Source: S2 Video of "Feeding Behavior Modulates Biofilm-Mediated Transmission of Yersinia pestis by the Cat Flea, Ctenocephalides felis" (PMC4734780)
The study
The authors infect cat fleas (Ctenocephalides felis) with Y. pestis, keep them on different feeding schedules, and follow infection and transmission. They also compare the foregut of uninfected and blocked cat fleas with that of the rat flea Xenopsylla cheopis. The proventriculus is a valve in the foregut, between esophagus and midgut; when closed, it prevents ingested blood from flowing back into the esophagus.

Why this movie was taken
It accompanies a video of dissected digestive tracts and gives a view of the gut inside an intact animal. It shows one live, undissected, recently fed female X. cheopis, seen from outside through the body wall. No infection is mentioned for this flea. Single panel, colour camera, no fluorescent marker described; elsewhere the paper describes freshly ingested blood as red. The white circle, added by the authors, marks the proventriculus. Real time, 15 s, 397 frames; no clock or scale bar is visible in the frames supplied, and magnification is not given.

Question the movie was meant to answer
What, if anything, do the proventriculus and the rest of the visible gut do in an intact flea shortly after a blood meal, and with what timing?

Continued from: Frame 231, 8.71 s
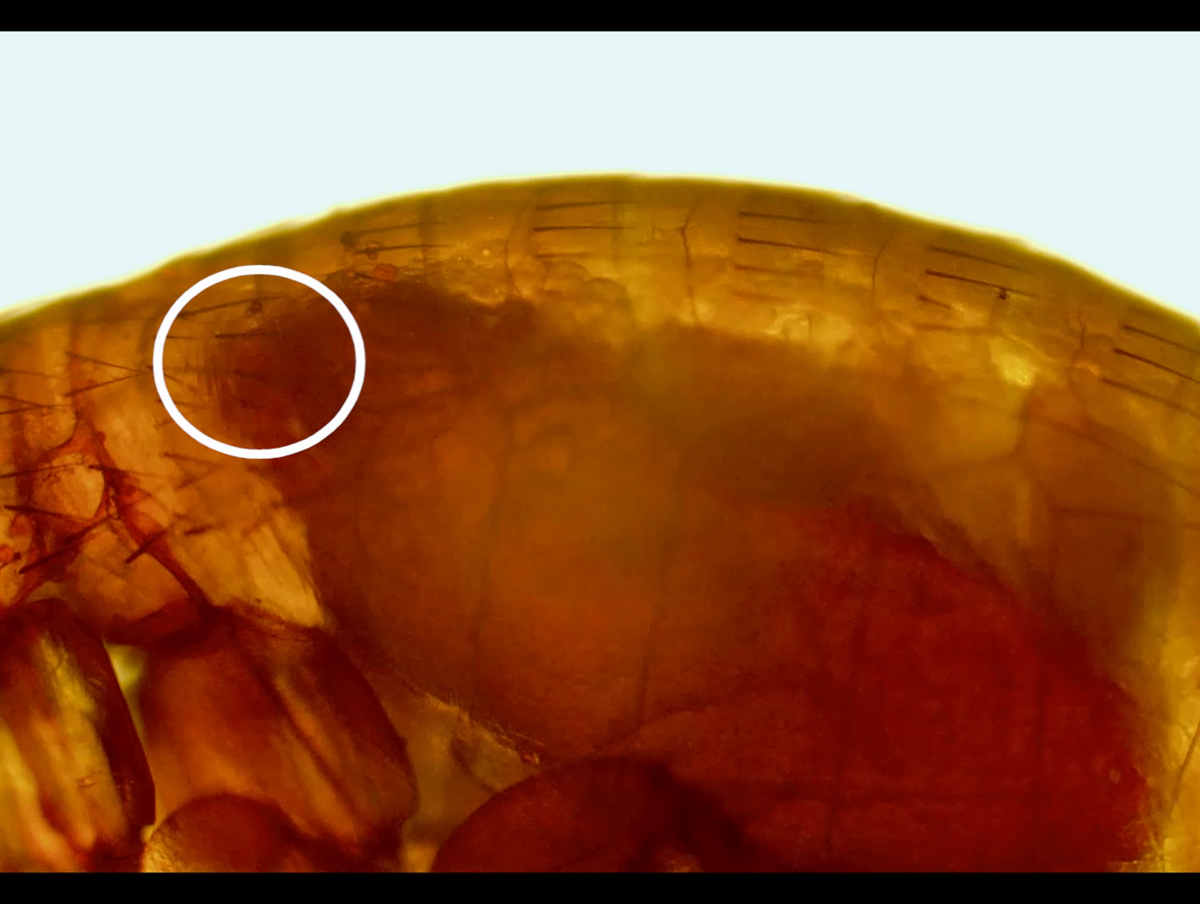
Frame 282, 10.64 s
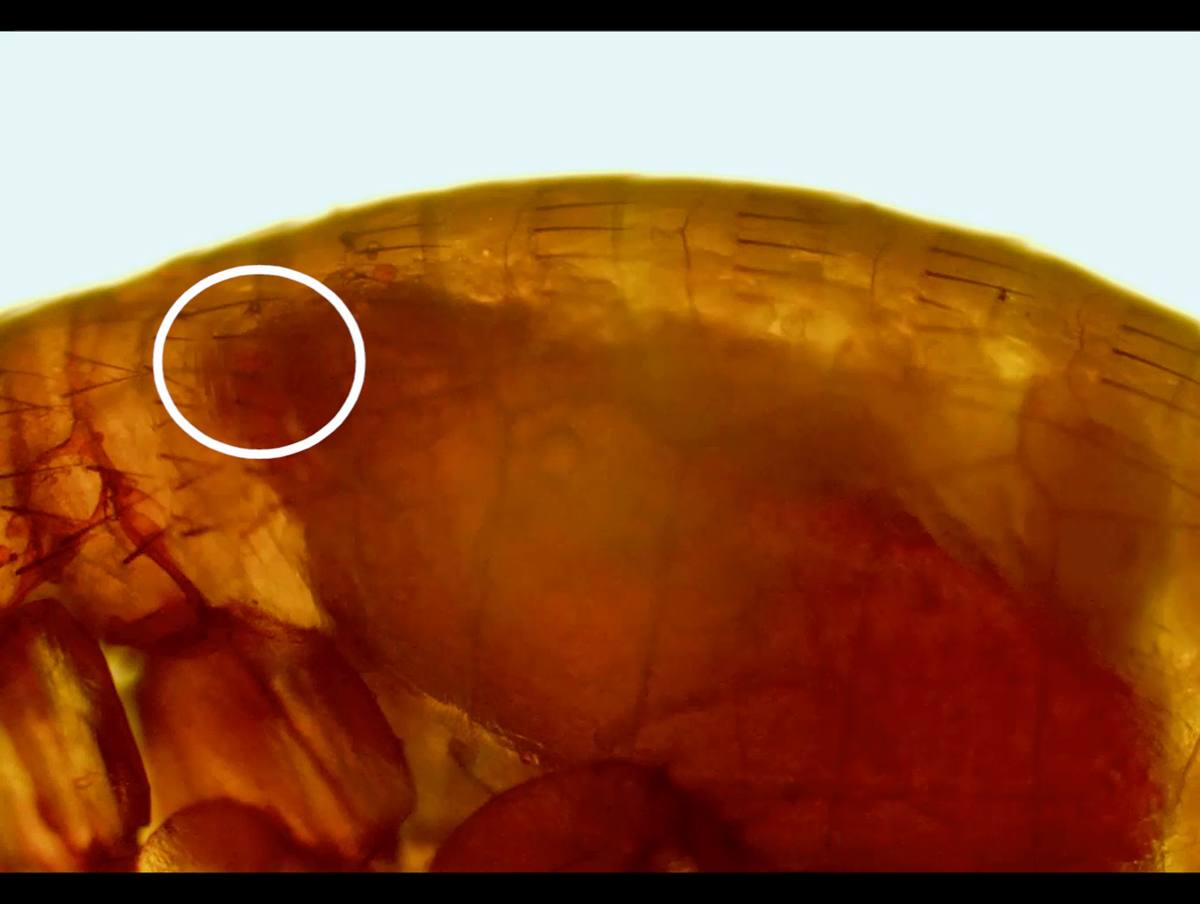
The midgut launches another squeeze almost on schedule and carries it forward along the gut. The meal's upper rear edge begins to hollow near 9.05 s, close to the predicted time, and its rear end bulges backward again by 9.36 s as blood returns behind the squeeze. By 9.70 s a bright gap has moved farther forward along that edge. It closes by about 9.9 s, when light appears along the lower edge, and by 10.30 s this nears the coxae as a paler notch opens dorsally closer to the valve. Indentation on both sides suggests a ring of circular muscle. Because the wave runs along both borders of the pale, cloudy region, that region is probably largely midgut rather than ovary or fat body. By 10.64 s the wall is quiet again, about 1.4-1.5 s after the start.

The proventriculus region refills near 9.05, 9.43, 9.81, 10.19 and 10.57 s, so the 0.38 s beat carries on unchanged. On average the refills from 9.43 s onward look darker than those in the preceding rest. The approaching squeeze may push more blood against the valve, though midgut bulging behind it could also darken the region.

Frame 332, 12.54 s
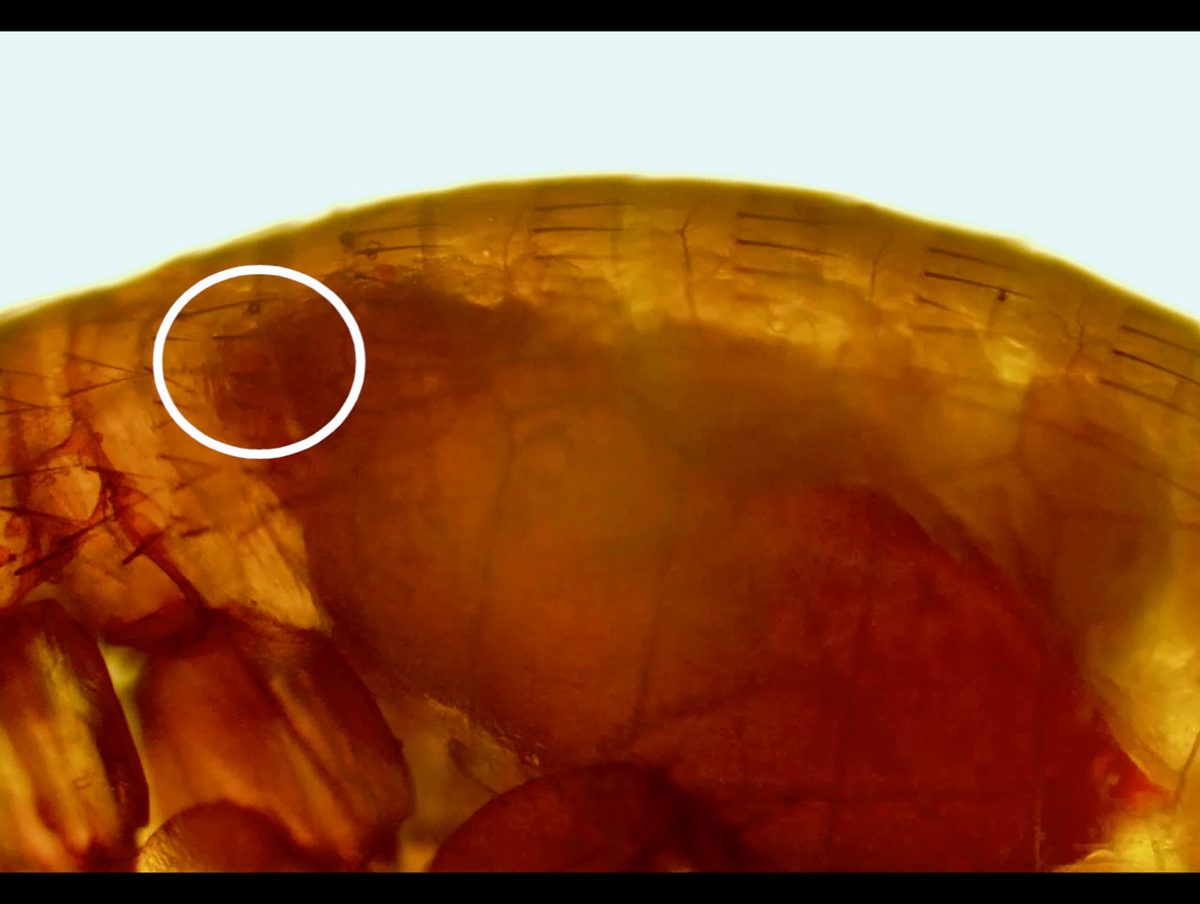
The midgut rests, contracts locally at its rear, then appears to begin another squeeze, later than the slow rhythm predicted. The rear end of the meal draws in from about 11.0 s, most strongly near 11.55 s, letting light through behind it, then swells back by about 12.2 s without any notch moving forward. It resembles the inward movement of the rear end during the kicking, but here the flea is still, so struggling is not needed to produce it. By 12.54 s the rear edge has narrowed and flattened again, with thinned, brighter blood at its lower tip, as at the 6.5 s onset. If this is the true start, near 12.4 s, the gap since the 9.05 s onset is about 3.35 s, so the spacing is looser than the earlier 2.6-2.8 s. The event near 11.55 s, close to the expected time, was probably a weak contraction that failed to spread, though hindgut movement could also tug on the rear wall.

The proventriculus region completes five beats meanwhile, refilling near 10.95, 11.33, 11.67, 12.08 and 12.46 s, so the delay in the midgut does not slow the valve. These refills look shallower than those during the previous wave. The leg bases stay nearly still, so kicking drives neither change.

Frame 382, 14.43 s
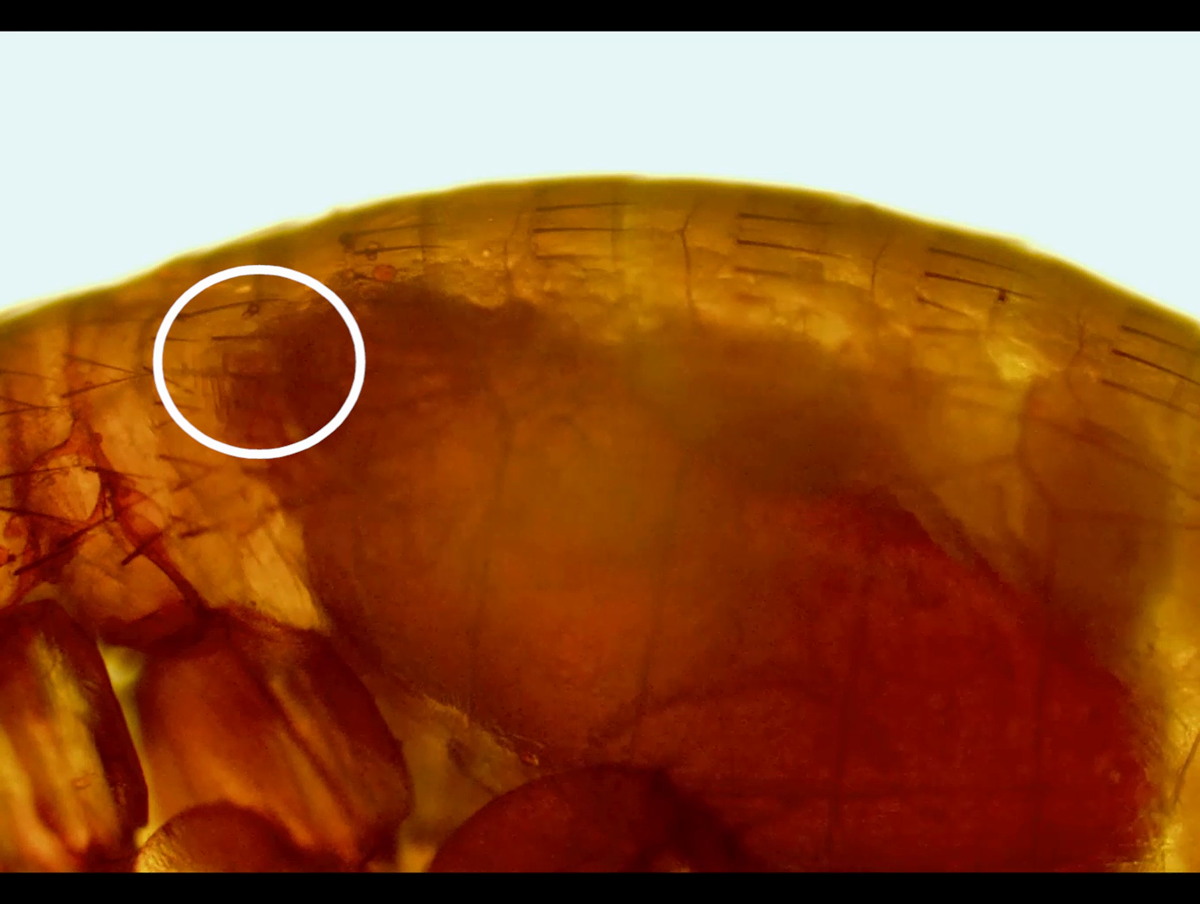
The midgut carries the squeeze that began near 12.4 s forward along its whole visible length, confirming this as the true start of a wave. By 12.84 s the pinched rear has swelled back with blood while a bright gap opens ahead of it on the upper edge. The gap is smaller and farther forward by 13.18 s, when light also shows through the leg over the lower edge. By 13.48 s both edges are indented near the thorax, and by 14.13 s the wall rests. This pairing again suggests a ring of circular muscle contracting in sequence, with the wall relaxing behind it, which would churn the meal. Five waves have now started about 2.6-3.4 s apart, each crossing the visible gut in about 1.3-1.5 s where it could be followed to the end.

The proventriculus region keeps its 0.38 s beat, refilling near 12.88, 13.22, 13.60, 13.98 and 14.32 s. The refills through 13.60 s are darker and the one at 14.32 s is paler again, so fuller refills have accompanied another wave. The wave may press blood toward the valve without changing its pace, though overlap with the bulging midgut could contribute.

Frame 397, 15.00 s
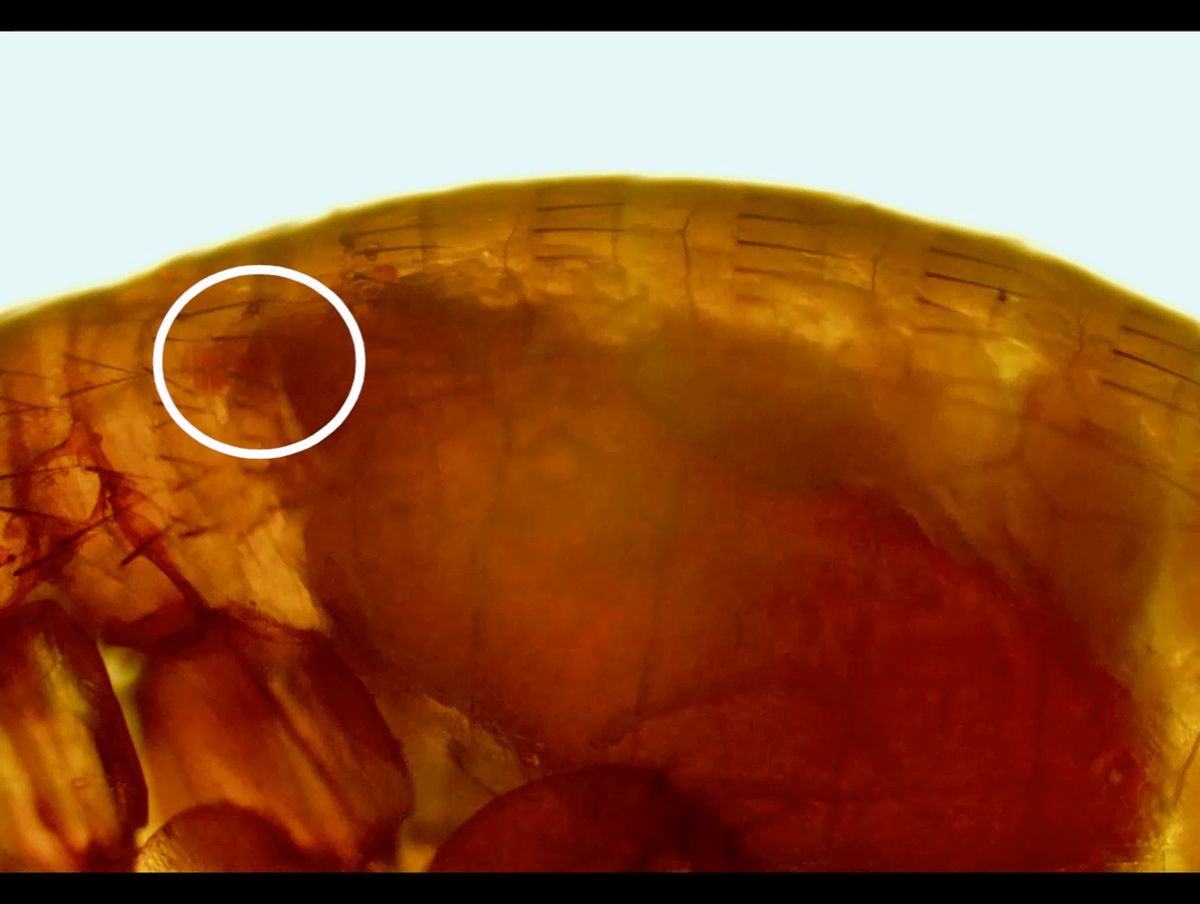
The proventriculus completes a full beat and begins another, with every step of the cycle visible. Its thoracic side, striated and clearing at 14.43 s, holds a small blood-tinted patch by 14.55 s, fills by about 14.70 s, is drawing back at 14.81 s and shows the isolated patch again at 14.92 s. The views at 14.43, 14.55 and 14.62 s recur at 14.81, 14.92 and 15.00 s, again giving about 0.38 s per cycle, or 2.6 beats per second.

The midgut shows no travelling squeeze and the leg bases stay still, so neither a midgut squeeze nor kicking is needed; the valve's own muscle probably drives the beat. The small patch is separate from the main midgut-side blood, perhaps blood held among the spines, which repeated closures could work against. The valve may also slide lengthwise, and flow direction remains unresolved. With waves 2.6-3.4 s apart, the next was due only from about 15.0 s, so its absence fits the slower rhythm.

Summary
In this recently fed female rat flea, the midgut stores the blood meal behind the proventriculus, the muscular valve that keeps it from running back. Both organs move, at different rates. The proventriculus region fills with blood and clears about 2.6 times per second, some 39 times in the clip, with no visible pause except around 4.9-5.2 s, where the beat cannot be followed. Its own muscle probably drives it. The midgut squeezes more slowly: waves begin near 1.1, 3.85, 6.5, 9.05 and 12.4 s, each running from the rear toward the thorax. Those that can be followed to the end take about 1.3-1.5 s before the wall rests. Both edges of the gut indent together, which suggests a ring of circular muscle that churns the meal. Twice the rear end drew in without sending a wave forward, at 5.4-6.4 s during the kicking and at 11.0-12.2 s while the flea was still. At 4.92 s the thorax appears suddenly arched, by a fast jerk or an edit; it then settles back while the legs kick until about 5.8 s. After this the beat and waves continue at their usual pace. The main blood mass shows no clear net loss by 15 s.

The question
The movie answers the question partly. It shows clearly that the foregut valve region and midgut both move in an intact flea. The valve region cycles every 0.38 s throughout, best seen at 0.2-4.8 and 5.3-15.0 s, somewhat faster than the roughly two contractions per second the authors give for dissected guts. Midgut waves start 2.6-3.4 s apart, best seen at 1.1-2.5, 9.05-10.5 and 12.4-13.9 s. The interval from 3.85 to 6.5 s spans the possible edit. The movie does not show whether the valve lumen opens and seals, which way blood flows, or whether any enters the esophagus. With one flea and 15 s, variation between fleas and with time after feeding remains unknown.

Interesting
First, the midgut waves run toward the valve, so each could press blood against it. Refills of the valve region do look darker during waves than between them. I am confident of the direction and of the darkening, but not of its cause: more blood may enter the valve, or the bulging midgut may overlap it. Other work describes midgut peristalsis forcing blood back through a valve that bacteria keep from closing (PMC5794196). High-speed imaging of fleas fed fluorescent beads could track the flow.

Second, the beat interval is the same during waves and between them, about 0.38 s, so the two rhythms keep separate time even though the refills vary with the waves. Separate pacemakers, perhaps within the gut muscle, could explain this; I am fairly sure of the separate timing, but the pacemakers are a guess. Isolated guts with nerves cut or silenced could locate them.

Third, in many beats a small blood-tinted patch appears on the thoracic side of the valve as it clears, then spreads back to join the midgut-side blood (0.34, 0.68, 5.15, 14.55, 14.92 s). It could be blood held among the spines or squeezed to the esophageal end, where bacteria in an infected flea might be retained or regurgitated. The patch is clear; its location is uncertain. Sections of fleas frozen in mid-beat, or labelled bacteria, could place it.

